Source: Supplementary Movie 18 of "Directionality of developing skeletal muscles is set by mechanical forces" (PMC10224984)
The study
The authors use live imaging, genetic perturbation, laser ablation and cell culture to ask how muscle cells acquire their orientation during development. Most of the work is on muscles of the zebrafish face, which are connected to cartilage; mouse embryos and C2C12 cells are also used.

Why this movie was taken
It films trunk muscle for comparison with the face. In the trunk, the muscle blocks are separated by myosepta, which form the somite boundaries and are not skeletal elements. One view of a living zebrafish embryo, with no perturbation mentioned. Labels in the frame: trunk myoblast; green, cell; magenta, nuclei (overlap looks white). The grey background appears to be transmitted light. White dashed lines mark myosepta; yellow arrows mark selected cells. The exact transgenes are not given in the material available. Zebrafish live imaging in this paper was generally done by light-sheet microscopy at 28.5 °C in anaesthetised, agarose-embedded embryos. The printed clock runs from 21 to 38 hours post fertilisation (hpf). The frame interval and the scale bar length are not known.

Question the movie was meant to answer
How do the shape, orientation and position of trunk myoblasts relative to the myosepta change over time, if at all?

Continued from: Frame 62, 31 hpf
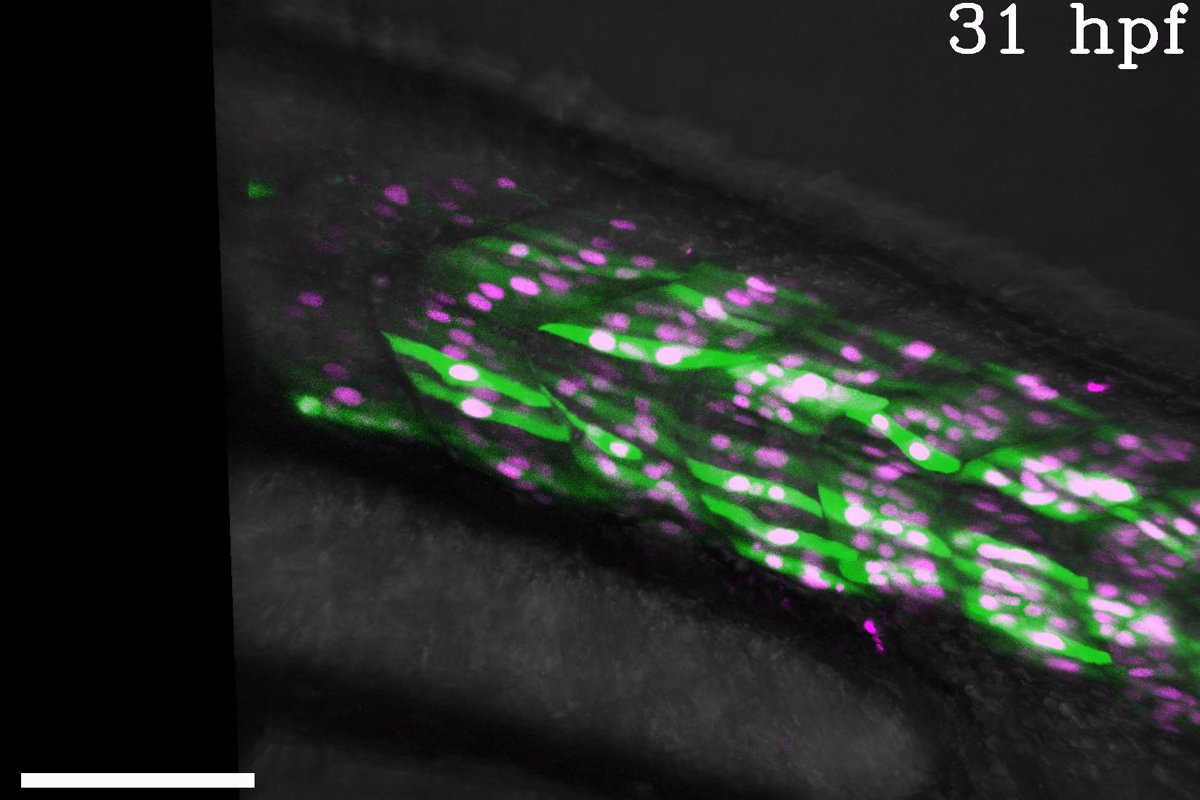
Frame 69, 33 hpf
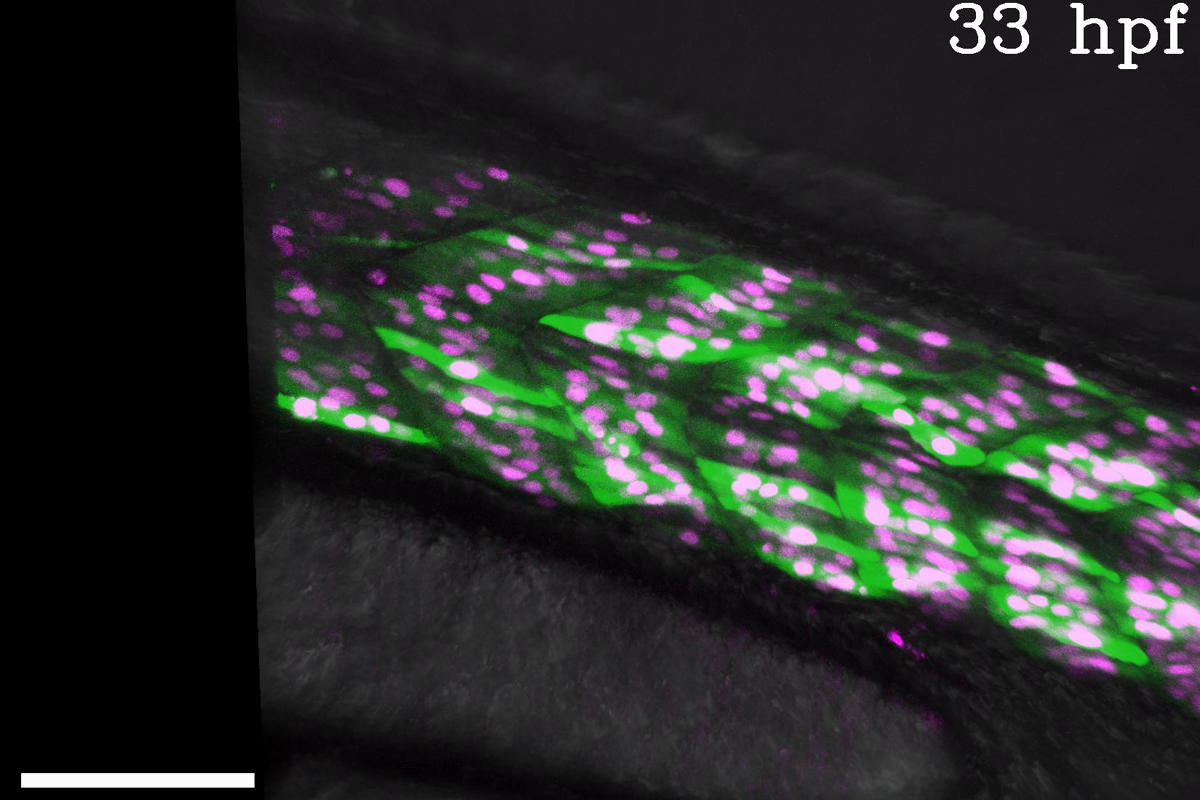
Most trunk myoblasts keep their head-to-tail arrangement while the muscle blocks look steadily fuller, but one cell fails. The slender cell that had shifted tailward breaks up between 32 and 33 hpf: its single nucleus splits into several compact beads and its body shrinks and becomes irregular. This looks like cell death, in a cell that had not been seen to span its segment. Neither the cause nor the order of detachment and death can be told. Beyond it, the upper cell of the anterior pair and the most ventral bright cell still span their segments, and the rear cell of the kinked strand keeps two nuclei at nearly constant spacing.

Anteriorly, many labelled nuclei and cells appear together: around 32 hpf the number of clear nuclei roughly doubles within about 45 minutes, and a ventral strand that had shown one bright end becomes a straight, bright fibre with three apparent nuclei. Nuclei farther back brighten much less in the same images. Fusion could add nuclei, but so abrupt and regional a change more likely reflects tissue coming into the imaged plane. It also differs from the gradual filling of the posterior segments from 26 hpf, which reporter accumulation can explain better.

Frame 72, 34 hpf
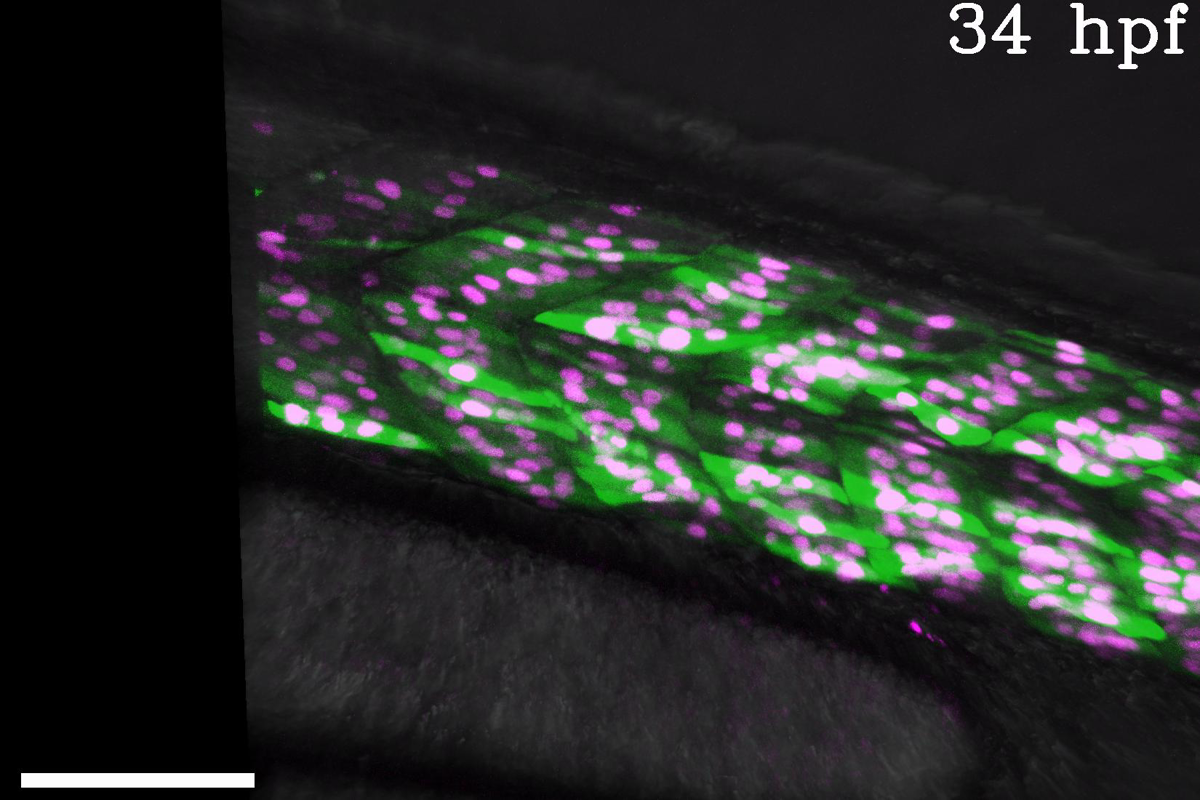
The trunk myoblasts hold their arrangement while the body axis straightens another two or three degrees. The anterior ventral fibre and the most ventral bright cell tilt by about as much as the axis, so the cells again appear to ride with their segments rather than reorient within them. The rear cell of the formerly kinked strand keeps its two nuclei at the same spacing, and its blunt end still meets the next cell across a narrow dark seam. By now fibre ends are probably anchored well enough to pass straightening movements along the chain, although neither adhesion nor force is visible.

Dorsally in a posterior segment, a nuclear patch resolves into two nuclei lying side by side, with thin parallel fibres nearby. They more likely belong to neighbouring fibres than to one multinucleate cell, a reminder that crowded nuclei alone do not show fusion. This could be a slight focal change, and no nucleus is seen joining a fibre.

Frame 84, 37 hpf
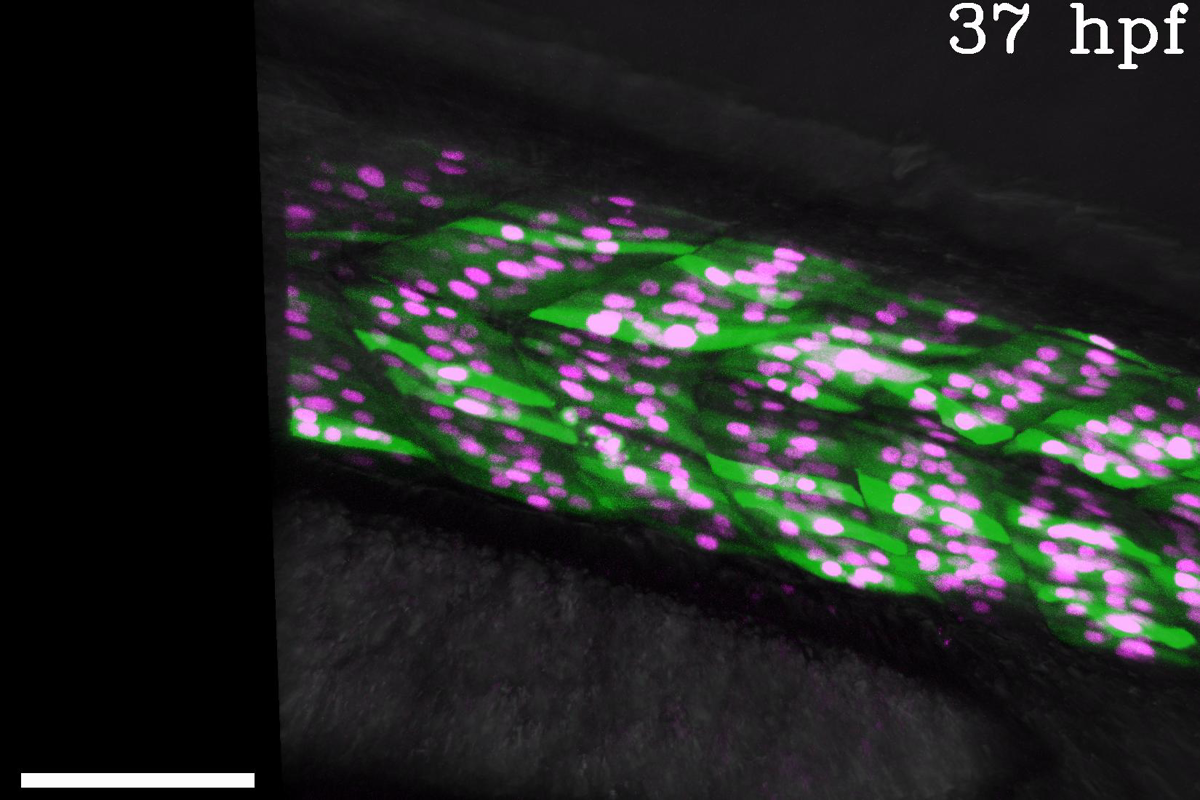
The muscle blocks are enlarging, and the myoblasts lengthen with them while keeping their alignment. Landmark nuclei lie roughly 6% farther apart along the trunk than at 34 hpf, and by about the same proportion from dorsal to ventral. The axis no longer flattens over this interval, so straightening within the image plane cannot explain the change; growth of the tissue in both directions probably does, although tilt out of the plane is not excluded. A ventral fibre in a middle segment lengthens by a similar proportion with both ends still at its boundaries. Myosepta moving apart probably stretch anchored fibres, which then add length.

In a posterior ventral segment, a wedge-shaped cell end becomes clearer and broader, its edge following the slanted myoseptum. The cell end therefore fits the slanted boundary without the whole cell turning. Crowded nuclei there separate, as enlargement or a slight focal change would allow; no nucleus visibly joins a fibre. The rear cell of the formerly kinked strand keeps its two nuclei nearly equally spaced.

Behind the marked anterior pair, the dying slender cell continues to come apart. The thread that had still tied it to the front myoseptum breaks into beads around 36 hpf, and only compact fragments remain.

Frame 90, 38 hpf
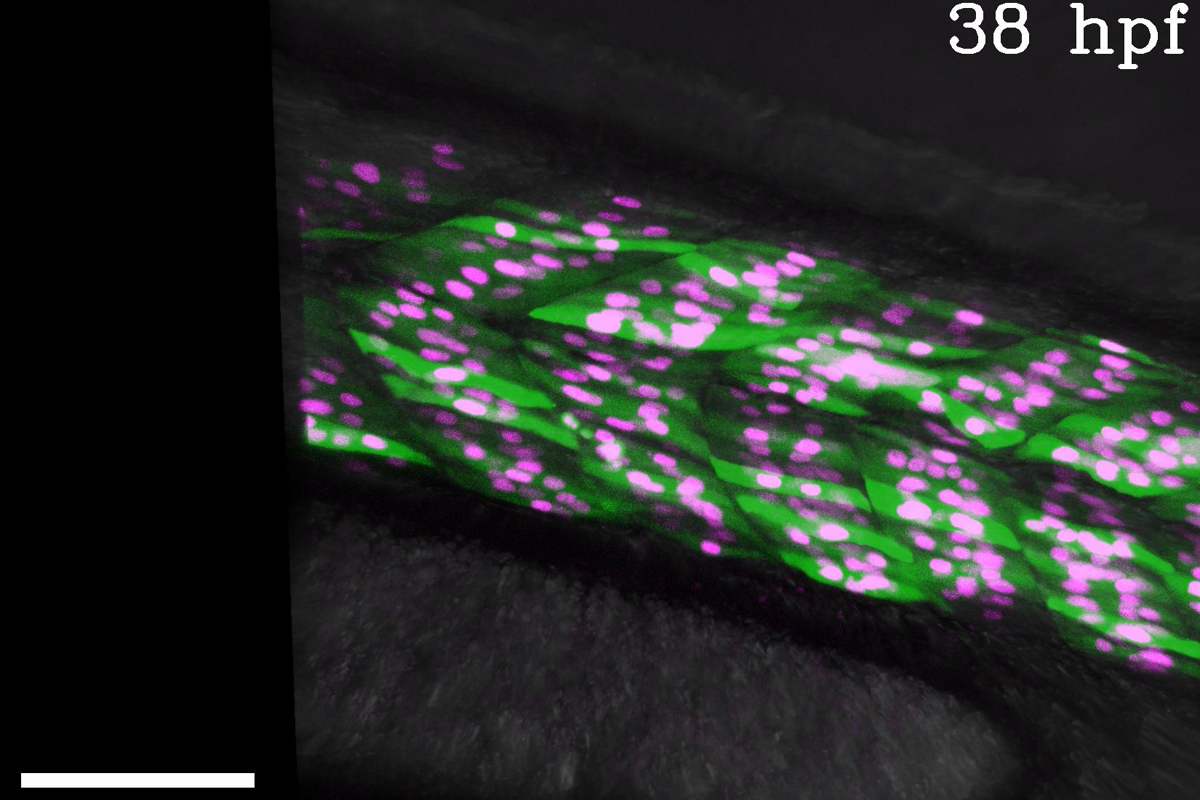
The muscle blocks keep growing while the myoblasts hold their orientation. Over this last stretch, landmark nuclei spread roughly 2% farther apart both along the body and from dorsal to ventral. The axis again does not rotate, so the enlargement continues without straightening. Fibre growth and tissue expansion are likely, though tilt out of the plane is not excluded.

The paired nuclei in a middle ventral fibre also move slightly apart, as expected if the fibre lengthens between boundaries. The wedge-shaped cell end still follows its slanted myoseptum, and no traceable living cell turns, detaches or crosses.

Across the movie, most traceable myoblasts begin roughly aligned, lengthen, and broaden against myosepta; one short cell became polarised beside a boundary in view, and a slender cell that never visibly spanned its block died. Alignment is not perfectly uniform: labelled ventral tissue now slopes about 8° more than dorsal, against about 2° at 26 hpf, probably reflecting chevron-shaped blocks. Myosepta may guide or merely stabilise this arrangement; without perturbation, the movie cannot distinguish these roles.

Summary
Trunk myoblasts form segment-spanning fibres by elongating between myosepta, which hold neighbouring blocks apart while, in zebrafish generally, letting anchored fibres pass force along the body. At 21 hpf most traceable cells already point from one myoseptum toward the next, though some reach only one boundary. By 23–25 hpf most span their segments as straighter spindles and meet cells in adjacent segments end to end. At 23 hpf one short, rounded cell beside a myoseptum becomes an aligned spindle within about 15 minutes. Around 26 hpf a slender process broadens into a blunt end at the boundary, probably as adhesion spreads.

The upper marked anterior cell becomes roughly 80% longer by 38 hpf, remaining between its boundaries as the block enlarges; after 34 hpf the tissue expands by about 8% both along and across the trunk. Labelled nuclei multiply and brighten gradually in the middle and posterior segments from 26 hpf, probably largely by reporter accumulation, but appear abruptly anteriorly at 32 hpf, more likely because other tissue enters the imaged plane. At least two fibres gain a second nucleus that brightens to match the first by 28 hpf; fusion is likely but not demonstrated.

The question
The movie answers this partly. Shape changes clearly: short or tapered cells become long, broad-ended fibres by 25–30 hpf. Orientation is mostly set before filming, but not in every cell: the short cell gains its alignment at the myoseptum at 23 hpf. Spanning cells show no large turn, yet they do not simply follow the straightening axis; the marked anterior ventral cells become roughly ten degrees or more oblique to it, and labelled ventral tissue slopes about 8° more than dorsal by 38 hpf. Position is stable for spanning cells: the upper marked cell stays within its block throughout, and no traceable cell crosses a myoseptum. One slender cell that had not visibly spanned its block shifts tailward at 30–31 hpf and then dies. Crowding after 28 hpf limits tracking, and without perturbation the movie cannot show whether myosepta cause or maintain alignment.

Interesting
First, boundary contact precedes full shape. The short cell rounds beside a myoseptum before it polarises, and the lone cell reaches its far boundary by a thin process at 21 hpf, thickens it by 24 hpf and broadens it lastingly only around 26 hpf. Repeated extension and filling of protrusions, followed by boundary capture, is known in zebrafish fast muscle (PMC2543113). Confidence is moderate, from one cell each; image laminin, integrin and membrane together, then disrupt adhesion.

Second, cells that do not span their segments seem to be lost. One plump cell becomes beads from 21 hpf, another rounds up at 24 hpf, and the slender cell fragments at 32–33 hpf. Failure to anchor could trigger death. However, a study of uninjured zebrafish saw no fibre or precursor death (PMC9399818), so light damage or labelling stress deserves equal weight. I am fairly confident of death, not of its cause; use a caspase reporter, lower illumination and ablation of one attachment.

Third, ventral fibres slope increasingly relative to the trunk axis. Chevron shaping of the blocks may tilt anchored fibres. Confidence is moderate because projection matters; measure three-dimensional angles against labelled myosepta, with and without chevron formation.

